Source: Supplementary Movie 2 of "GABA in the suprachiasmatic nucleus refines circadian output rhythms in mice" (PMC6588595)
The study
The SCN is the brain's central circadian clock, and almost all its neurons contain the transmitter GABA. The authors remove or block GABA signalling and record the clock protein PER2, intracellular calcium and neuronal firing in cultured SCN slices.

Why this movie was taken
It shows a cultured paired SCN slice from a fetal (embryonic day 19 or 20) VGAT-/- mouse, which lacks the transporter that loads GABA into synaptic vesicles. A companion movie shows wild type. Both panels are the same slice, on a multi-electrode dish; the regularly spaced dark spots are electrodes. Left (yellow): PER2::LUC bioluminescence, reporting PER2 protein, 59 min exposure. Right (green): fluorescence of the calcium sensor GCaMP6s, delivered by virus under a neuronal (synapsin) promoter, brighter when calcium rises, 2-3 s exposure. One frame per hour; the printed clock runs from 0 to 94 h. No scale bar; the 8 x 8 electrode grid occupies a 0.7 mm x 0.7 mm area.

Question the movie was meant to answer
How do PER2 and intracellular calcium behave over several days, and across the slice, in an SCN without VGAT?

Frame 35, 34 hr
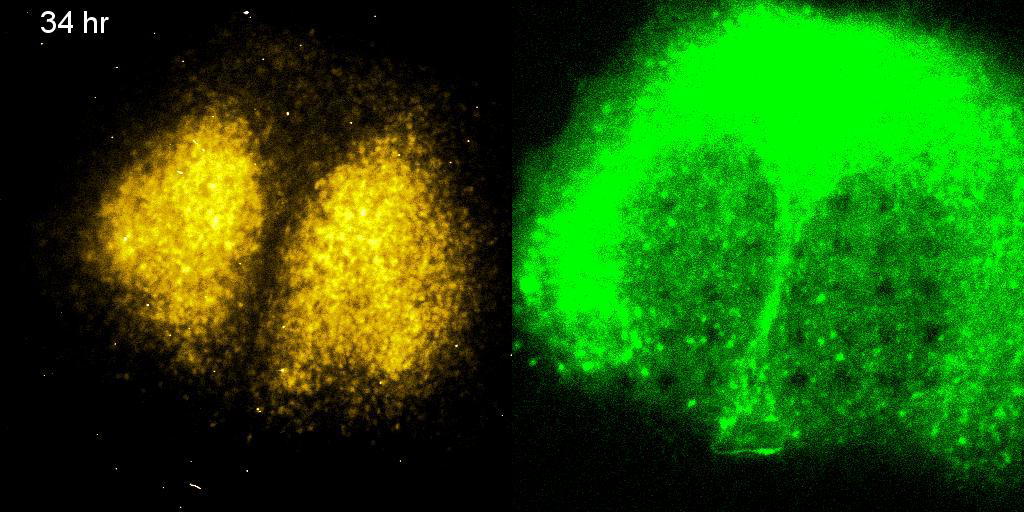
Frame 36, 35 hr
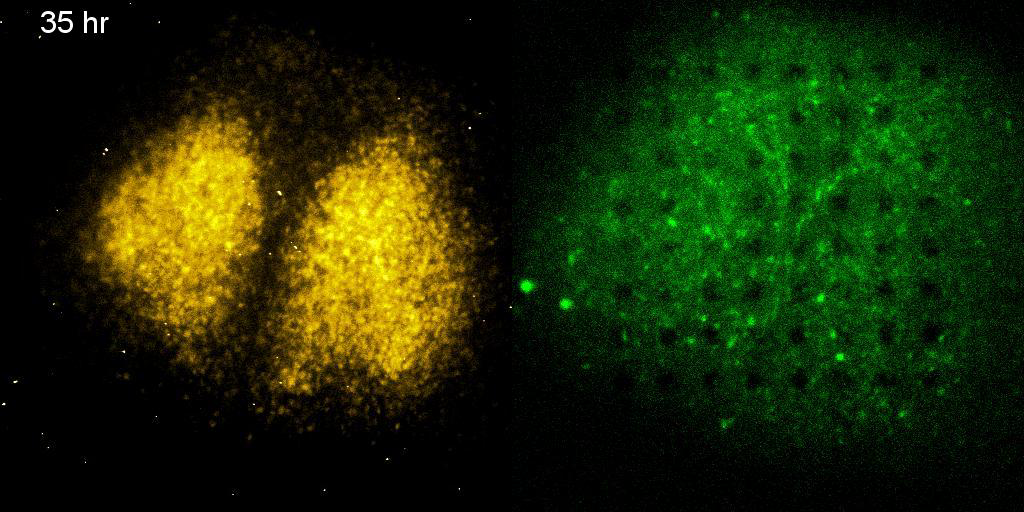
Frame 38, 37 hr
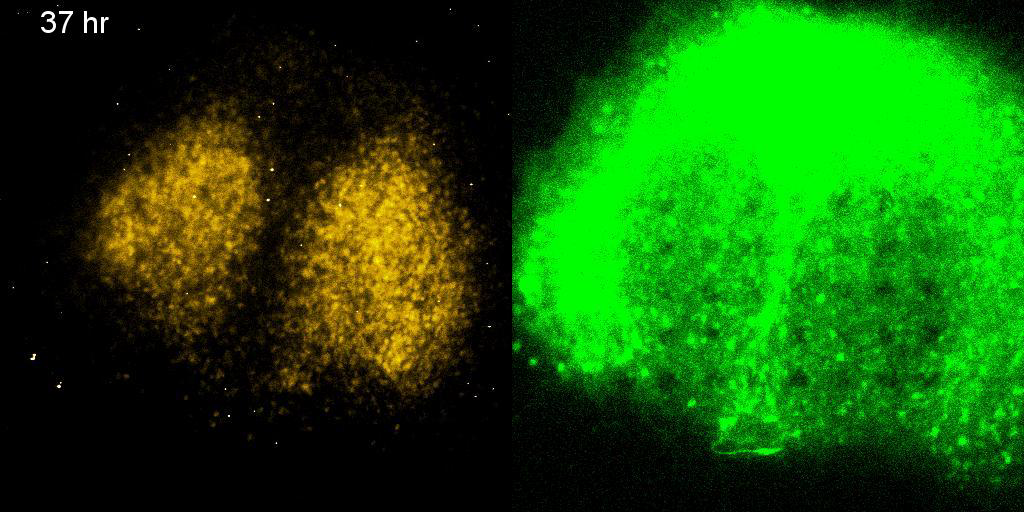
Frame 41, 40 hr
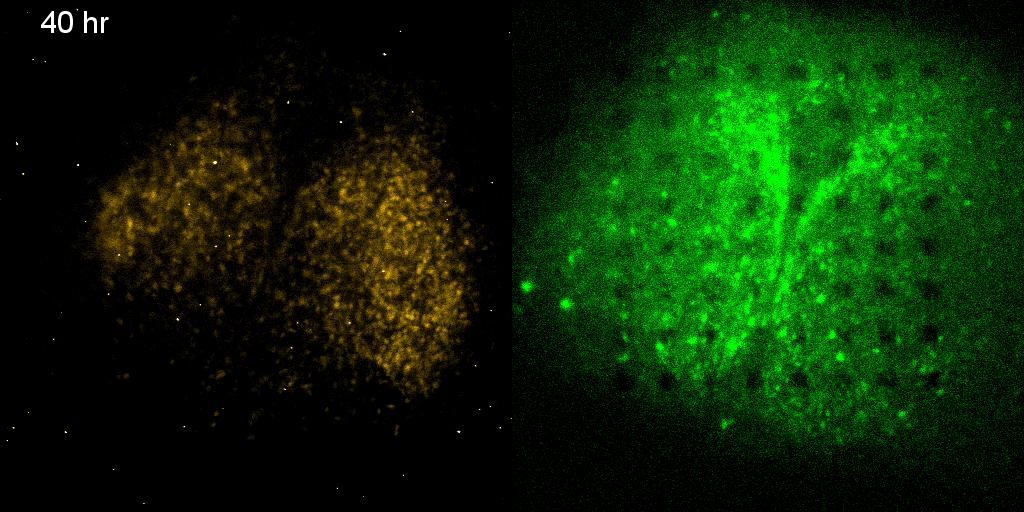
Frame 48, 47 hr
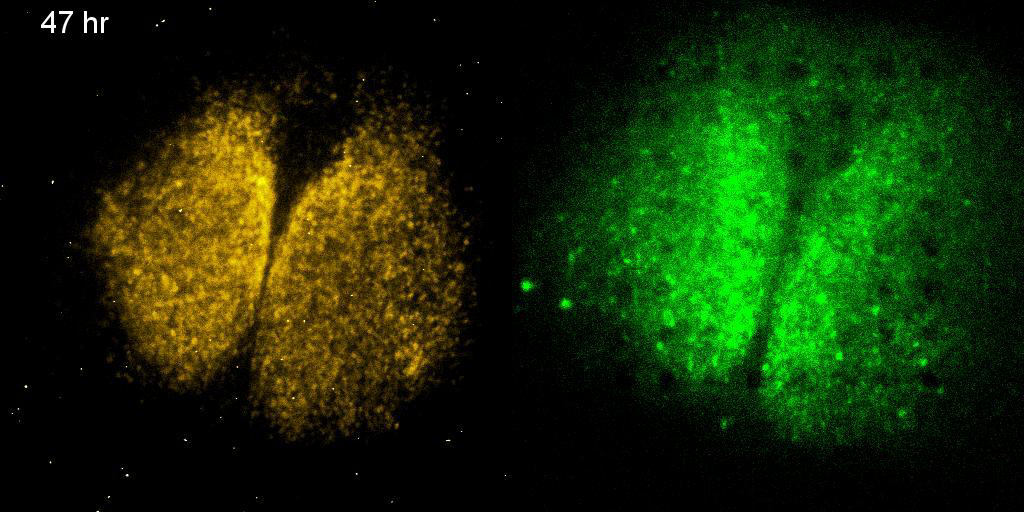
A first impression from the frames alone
Spread of bursts into the SCN may be gated by circadian phase. Seen: bursts with similarly saturated dorsal tissue differ in how far the nuclei join. At 34 and 37 h, near the SCN calcium trough, the nuclei are sharply bounded low-calcium islands. At 29 h they are much brighter. At 70, 73 and 86 h, when SCN calcium is high or rising, most of the slice saturates and mainly the partner's late-phased lateral interior is spared. Known: SCN excitability varies over the day. Inference: each SCN region may admit the burst only near its own excitable phase, so the clock would set how far an unchecked network event spreads. Confounds are saturation, scattered light, rising sensor signal, high resting SCN calcium and the moment of the burst that was sampled.

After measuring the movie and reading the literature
Clock-gated burst spread not shown; clipping misleads
In one brain-clock slice lacking GABA release, bursts look as if they enter the clock nuclei only at certain hours, but after subtracting the resting glow and allowing for burst size, 12 bursts show no detectable dependence on time of day, although a weak effect would have been missed.

The decisive test, unsaturated minute-by-minute recording across phases, cannot be run on these movies. What follows is from one slice and 12 hourly-sampled bursts.

Without vesicular GABA release this slice fires bursts that light up the hypothalamus around the paired clock nuclei. The first reader saw the nuclei as dark islands in some bursts and swallowed in others, and proposed that the local clock sets how far a burst spreads.

The pictures are as described. The inference is not supported. The bursts were called similar because the dorsal tissue was equally bright, but it is clipped in all of them. Surround that never clips rose 51-64 units at 29, 34 and 37 h, and 111-151 at 70, 73 and 86 h. The 'joined' late bursts are larger and sit on brighter resting tissue.

In pixels of the partner's lateral interior that never saturate, nuclear rise follows surround rise (r 0.96, 12 bursts). The nuclear share has no detectable relation to local PER2 phase: p 0.92 with one surround, 0.77 with another. The same pixels' resting calcium is strongly circadian, so the phase estimate works. Injected three-fold gating is always found, two-fold in 67% of trials, 1.5-fold in 29%. Strong gating is disfavoured; weak gating is open.

Two direct comparisons agree. The island burst at 37 h and the engulfing burst at 86 h fall at one circadian phase, and the island burst has the larger share (0.90 against 0.72). Adding the 34 h burst, scaled and clipped, to later resting images rebuilds the near-total saturation and the spared lateral patch, though it predicts somewhat too much clipping.

Results against me: the share ranges from 0.54 to 1.23 and exceeds 1 in 3 of 12 bursts against the dim ventral surround. In four nuclear zones, using 8 bursts, a weak swing of 1.2-1.4-fold remains, not significant (p 0.39-0.66). Dividing by baseline gives 2.1-fold, p 0.26. Medial nuclei could not be tested in the late bursts.

Movie 4, the same slice, shows one burst in which the share goes from 0.50 to 0.75 and back to 0.61; the moment sampled can thus cause much of the scatter. The wild-type movie lacks such bursts.

The source paper reports burst abundance independent of phase (Fig. 2e, Supp. Fig. 5) but not regional calcium gain. Not tested: why the nuclei rise less than the lateral surround, seen in 12 of 12 bursts. Out-of-focus light contributes by an unknown amount; off-tissue glow is too small to be the whole.

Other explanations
1. Circadian gating (the reader's). For: raw look; weak non-significant swing of 1.2-1.4-fold in four zones, fitted peak 9-12 h from the PER2 trough; dF/F swing 2.1-fold, p 0.26. Against: 12-burst tests p 0.77-0.92; 37 vs 86 h; the lowest ratio, 0.54 at 73 h, comes at the highest resting calcium of the 12 bursts, opposite to the prediction. Strong (3-fold) gating is disfavoured; weak gating stays open. Likelihood of gating strong enough to make the contrast: 0.05.

2. Burst stage. A 2-3 s hourly exposure samples an event of several seconds. For: Movie 4 ratio changes 1.5-fold; partner-lateral half-rise at frame 204.9 against 202.3 for right-lateral surround (about 0.1 s per frame). Likely source of residual scatter; cannot be assigned hour by hour.

3. Scattered or out-of-focus light as source of the nuclear rise. For: rise falls inward (81 at edge to 39 inside at 34 h). Against as the whole: off-tissue glow rises about 8 while three nuclear zones rise 70-83; repeatable fine texture, split-half r 0.76-0.86, though compression and compressive display could add to it. Fraction unknown.

4. Slow build-up of sensor or network over days: top-edge ratio falls with day, r -0.64; detrending leaves no phase effect.

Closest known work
PMC6588595 (source, opened): nearest. Same slice; bursts at all phases, abundance independent of phase. Differs: no regional calcium gain. What is left: only the negative test of regional gain here.
PMC7490422 (TRESK, opened at passages): SCN basal calcium higher by day than night; TRESK loss raises nocturnal calcium and blunts responses. Differs: acute adult slices, applied drugs, no network bursts.
PMC10229097 (opened at passages): evoked calcium in young and old SCN, by day. Differs: no phase comparison, no bursts.
Abstracts only: PMC3244417 (light excites more SCN neurons at night than day), PMC8631794, PMC5562299.
No paper on phase-gated spread of disinhibited bursts into the SCN was found in 6 searches; the search is limited to open titles and abstracts.

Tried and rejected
Dorsal box as burst gauge: clipped. Medial nuclear boxes at 70, 73, 86 h: 71-100% saturated. Top-edge surround: near black level, inflates early ratios; reported as a second gauge only. dF/F: the baseline is itself circadian, so it builds in a phase effect; reported (2.1-fold, p 0.26). Simple unmasked ratios vary 0.02-2.0 and were rejected for clipping and small events. Frames 30 and 71 follow a burst frame at 29 and 70 h and were dropped from the 12-burst test. My earlier wording 'equally at all phases' and 'sharp border at all phases' is withdrawn: power is limited and borders are clipped in late frames.

